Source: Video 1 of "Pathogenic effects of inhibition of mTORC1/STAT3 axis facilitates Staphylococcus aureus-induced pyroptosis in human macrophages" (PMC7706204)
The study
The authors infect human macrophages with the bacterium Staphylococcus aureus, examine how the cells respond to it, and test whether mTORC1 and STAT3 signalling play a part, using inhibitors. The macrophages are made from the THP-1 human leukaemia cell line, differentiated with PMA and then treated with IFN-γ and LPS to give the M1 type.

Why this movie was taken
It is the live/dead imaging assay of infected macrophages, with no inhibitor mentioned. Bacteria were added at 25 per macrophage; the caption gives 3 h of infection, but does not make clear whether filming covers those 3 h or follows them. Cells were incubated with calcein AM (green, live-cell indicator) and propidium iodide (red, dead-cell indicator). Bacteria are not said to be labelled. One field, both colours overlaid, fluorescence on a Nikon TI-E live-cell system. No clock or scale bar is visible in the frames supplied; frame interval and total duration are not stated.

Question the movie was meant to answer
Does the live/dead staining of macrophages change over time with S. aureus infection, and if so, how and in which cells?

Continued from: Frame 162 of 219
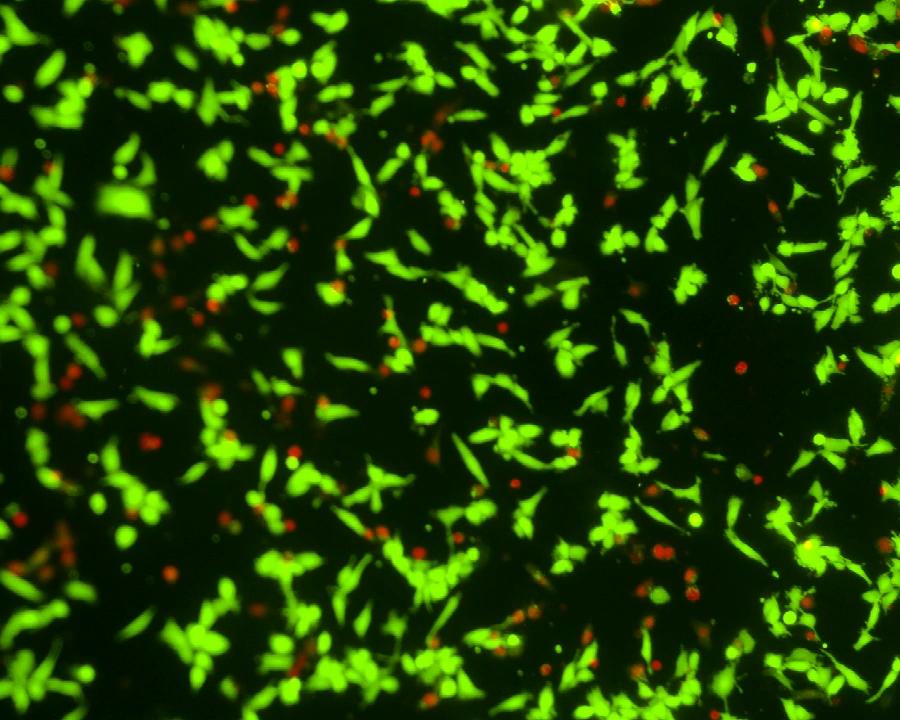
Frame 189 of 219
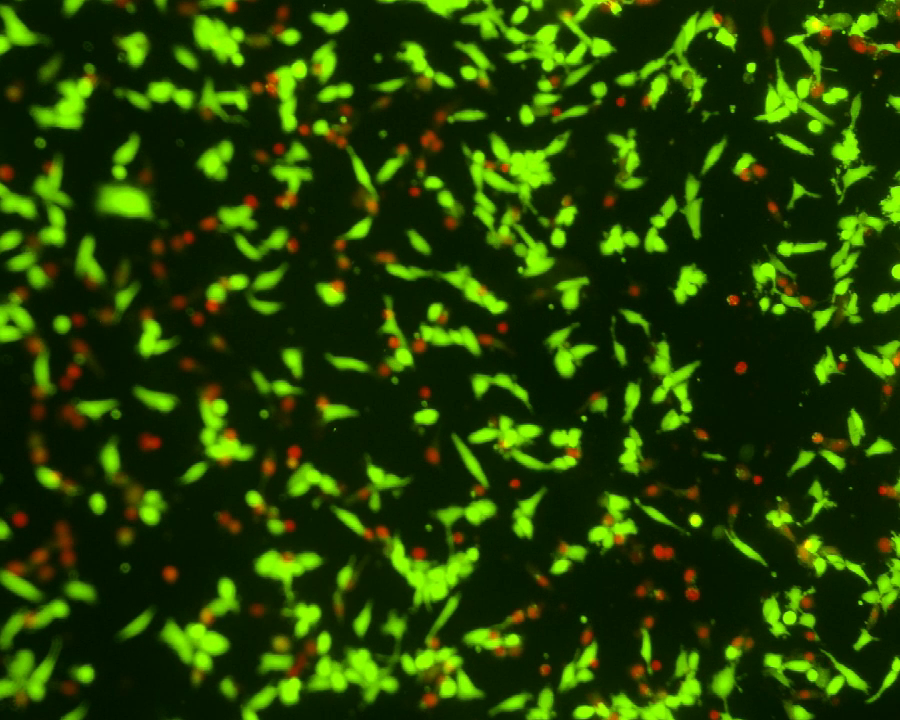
Membrane failure is still spreading through the attached macrophages: more than forty lose calcein, eight or nine in each new image against about three per image around frame 143, though most still stay sealed. PI-positive bodies rise from about 120 to nearly 190. Failures come in successive steps rather than one wave, so cells probably reach a lytic threshold at different times.

A spindle in the left half becomes dim and grainy first and gains weak PI later. A rounded cell below a left-hand cluster stays filled much longer, then dims and stains, while cells in that cluster fail around the same time. This could mean shared local exposure to toxin or bacteria, but intact cells still touch dead ones. Another spindle shows dimming and PI together, so the lag varies or is too short to resolve.

Faint round haloes again appear for one image each at right. One touches a cell at lower right that was already dimming and that then takes up PI. Membrane ballooning, as pyroptotic cells show elsewhere, could produce it, but similar haloes with ringed structure appear in empty gaps, so floating material remains the likelier reading.

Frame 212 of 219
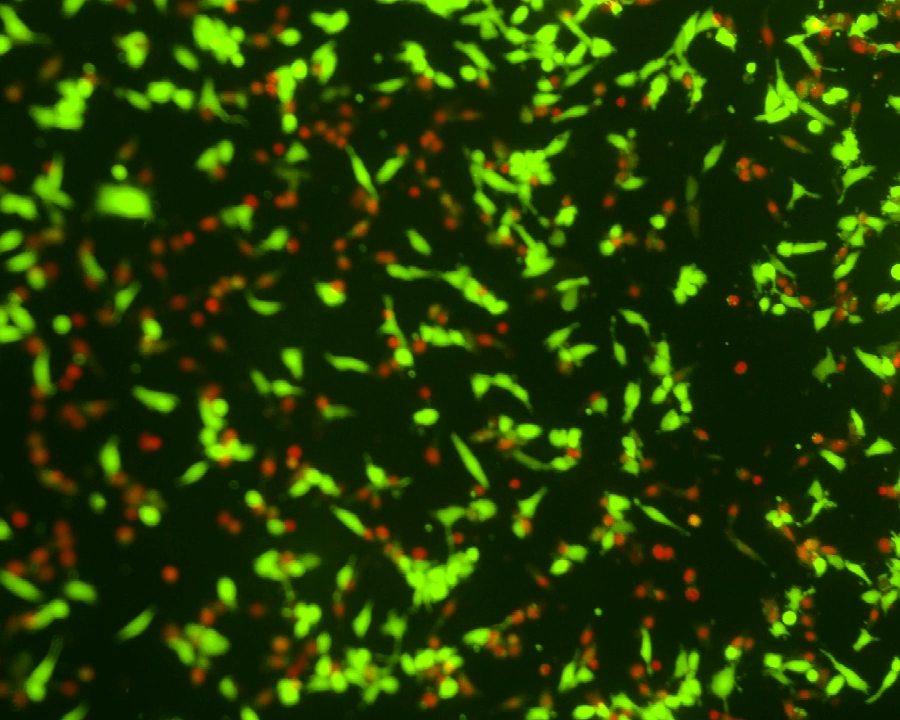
Membrane failure among the attached macrophages is now at its fastest so far: nearly seventy lose calcein, about thirteen in each new image, although more than half still look sealed. A small spindle in the upper middle dims first and then becomes a PI-stained outline, while an oval cell left of centre stays filled longer, then shows mixed signal and finally PI.

Several members of a group just below centre fail in place, some leaving compact PI spots that are probably nuclei, while others in the group keep their calcein. Of two adjacent curved cells at left, too, only one dies, so local exposure may raise the risk without making neighbours die together.

A rounded cell at lower right still holds much calcein as its PI signal rises, and loses most of it only by the end, so calcein loss does not always come first. Its dye may be trapped in organelles, which pyroptotic cells retain after their membrane opens (PMC10611922), or its lesions may differ. Accumulating toxin or host death signalling could drive this acceleration, but neither is visible.

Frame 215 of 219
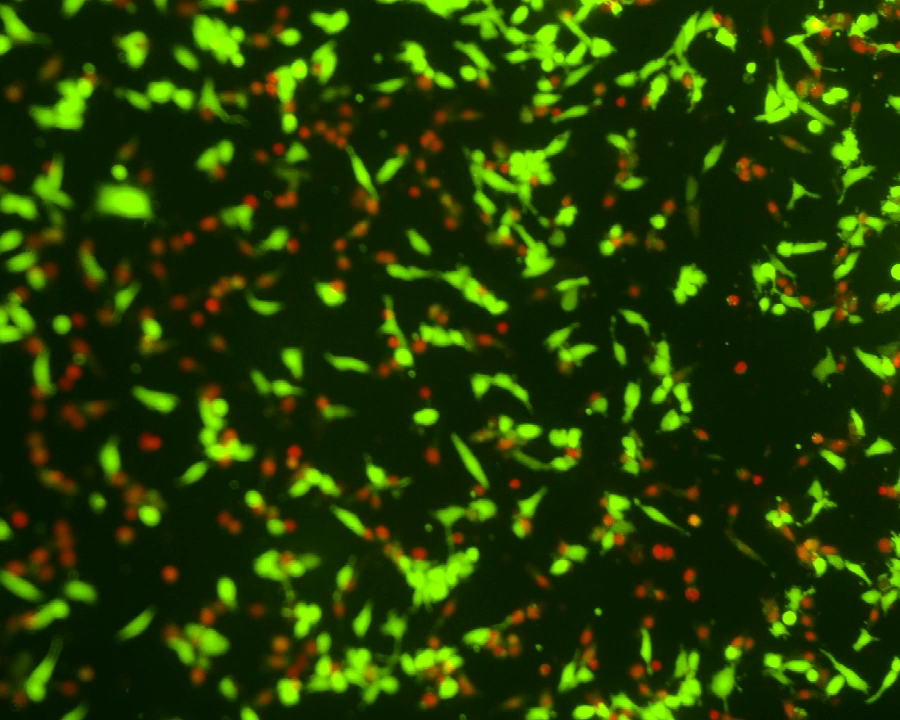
No macrophage visibly loses calcein or gains PI over these frames, and cells already in mixed or dim states, such as the elongated remnant at lower right, stay exactly as they were. Loose bodies and faint haloes do not move either, because these frames repeat one image; this does not show that killing by toxin or host death signalling has paused.

The population therefore stands where the last step left it: many cells have breached membranes, yet more than half still appear to retain calcein, including some touching PI-positive neighbours. Each image has been held for five frames throughout, so comparing deaths per image is sound as long as the images were taken at regular intervals, which is not stated.

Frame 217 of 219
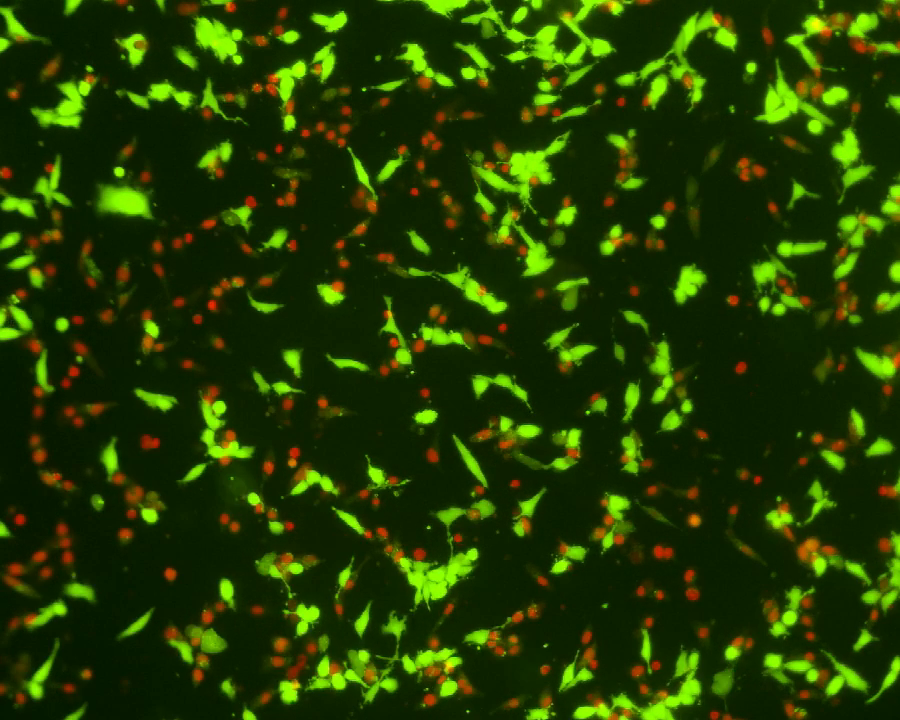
More attached macrophages have lost membrane integrity, about fifteen in the single step between images, so killing has not paused. In the cluster at lower left, one cell drops to a dim, grainy remnant while its neighbour becomes a PI-stained remnant, yet an adjoining cell keeps its calcein. A spindle at the far lower left also changes from calcein-filled to mostly PI-stained, and one at upper right fades to a faint outline with little PI so far. The mixed outcomes fit individual lytic thresholds, with toxin or host death signalling still unseen. Of the macrophages that can be followed from early on, close to half have now lost their calcein.

Focus has also returned, so the thin, beaded processes are newly resolved rather than newly grown, and some dim cells may have been hidden by blur. PI resolves into compact spots that are probably nuclei. Several small haloes sharpen into points, so at least those were defocused particles, which again argues against ballooning as the usual source of such haloes.

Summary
M1 THP-1 macrophages exposed to S. aureus retain calcein while their membranes are sealed and admit PI once they are breached. No clock is shown; the movie holds each of about 45 images for five frames. At frame 1 nearly all cells held calcein, with about twenty PI-positive bodies among them. Two small attached cells had already leaked by frame 16, and about seven had failed in place by frame 57, one after rounding up; most new PI bodies until then were loose dead cells settling or drifting. Eight or nine more failed by frame 89 and as many again by frame 116. Losses then ran at about three per image to frame 157, eight or nine between frames 162 and 189, and thirteen or more from there to the end. Most dying cells lost most of their calcein between one image and the next, kept a faint outline and ended with compact PI spots, probably nuclei. This favours lytic death. Bacterial toxins and host programmes could both act: in other work the S. aureus toxin LukAB kills THP-1 monocytes through host NLRP3 and ASC (PMC4466499). At frame 217 nearly half of 362 traced cells had lost calcein; the rest still held it, often beside dead neighbours.

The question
Yes: the staining shifts from almost all calcein-positive to a mixture, with PI-positive bodies rising from about 20 to nearly 290. Frames 1, 57, 116, 189 and 217 show the trend. The change occurs in attached macrophages of spread, spindle and rounded shapes, singly and in clusters, across the whole field, somewhat more in the left third (about 58% lost, against 43% elsewhere). It is gradual across the population and accelerates late. Early PI gains mainly reflect settling dead cells; in-place deaths dominate later.

The movie answers the question partly. It shows the change in time and in which cells clearly, but not that infection caused it: there is no uninfected control, bacteria are unlabelled, and light or dye toxicity remains possible. Real elapsed time is unknown; if the movie spans the 3 h of infection, images would be about four minutes apart.

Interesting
1. The order of dye exchange varies. Among about 85 cells that could be timed, most gained clear PI in the same image as calcein fell by half or one to a few images later, and about one in eight earlier. Calcein and PI are similar in size, so the lag may reflect slow PI accumulation on nucleic acid, or calcein quenching or export, rather than pore size alone; in pyroptotic mouse macrophages PI also stains more slowly than a smaller dye (PMC5682879). Order: fairly sure; cause: unsure. Test: single-cell traces at known intervals, dextrans of several sizes, and toxin-deficient bacteria.

2. Adjacent macrophages often have different fates. Close neighbours shared the same outcome only slightly more often than chance (57% against 50%), and when both died their times were not clearly closer than random pairs. Bacterial load or host state could set individual thresholds, with local toxin adding a little risk. Different fates: sure; weak clustering: moderately sure. Test: fluorescent bacteria, load per cell against time of death, and spatial statistics with uninfected controls.

3. Dead cells mostly remain as compact PI-stained nuclei in place, with little obvious fragmentation or clearance by surviving neighbours. This could mean lysis with poor corpse uptake, or too short a movie; pyroptotic corpses keep their organelles elsewhere too (PMC10611922). Moderately sure. Test: LDH release, gasdermin D cleavage, phospho-MLKL and caspase-3 assays, pathway inhibitors, and labelled-corpse uptake.

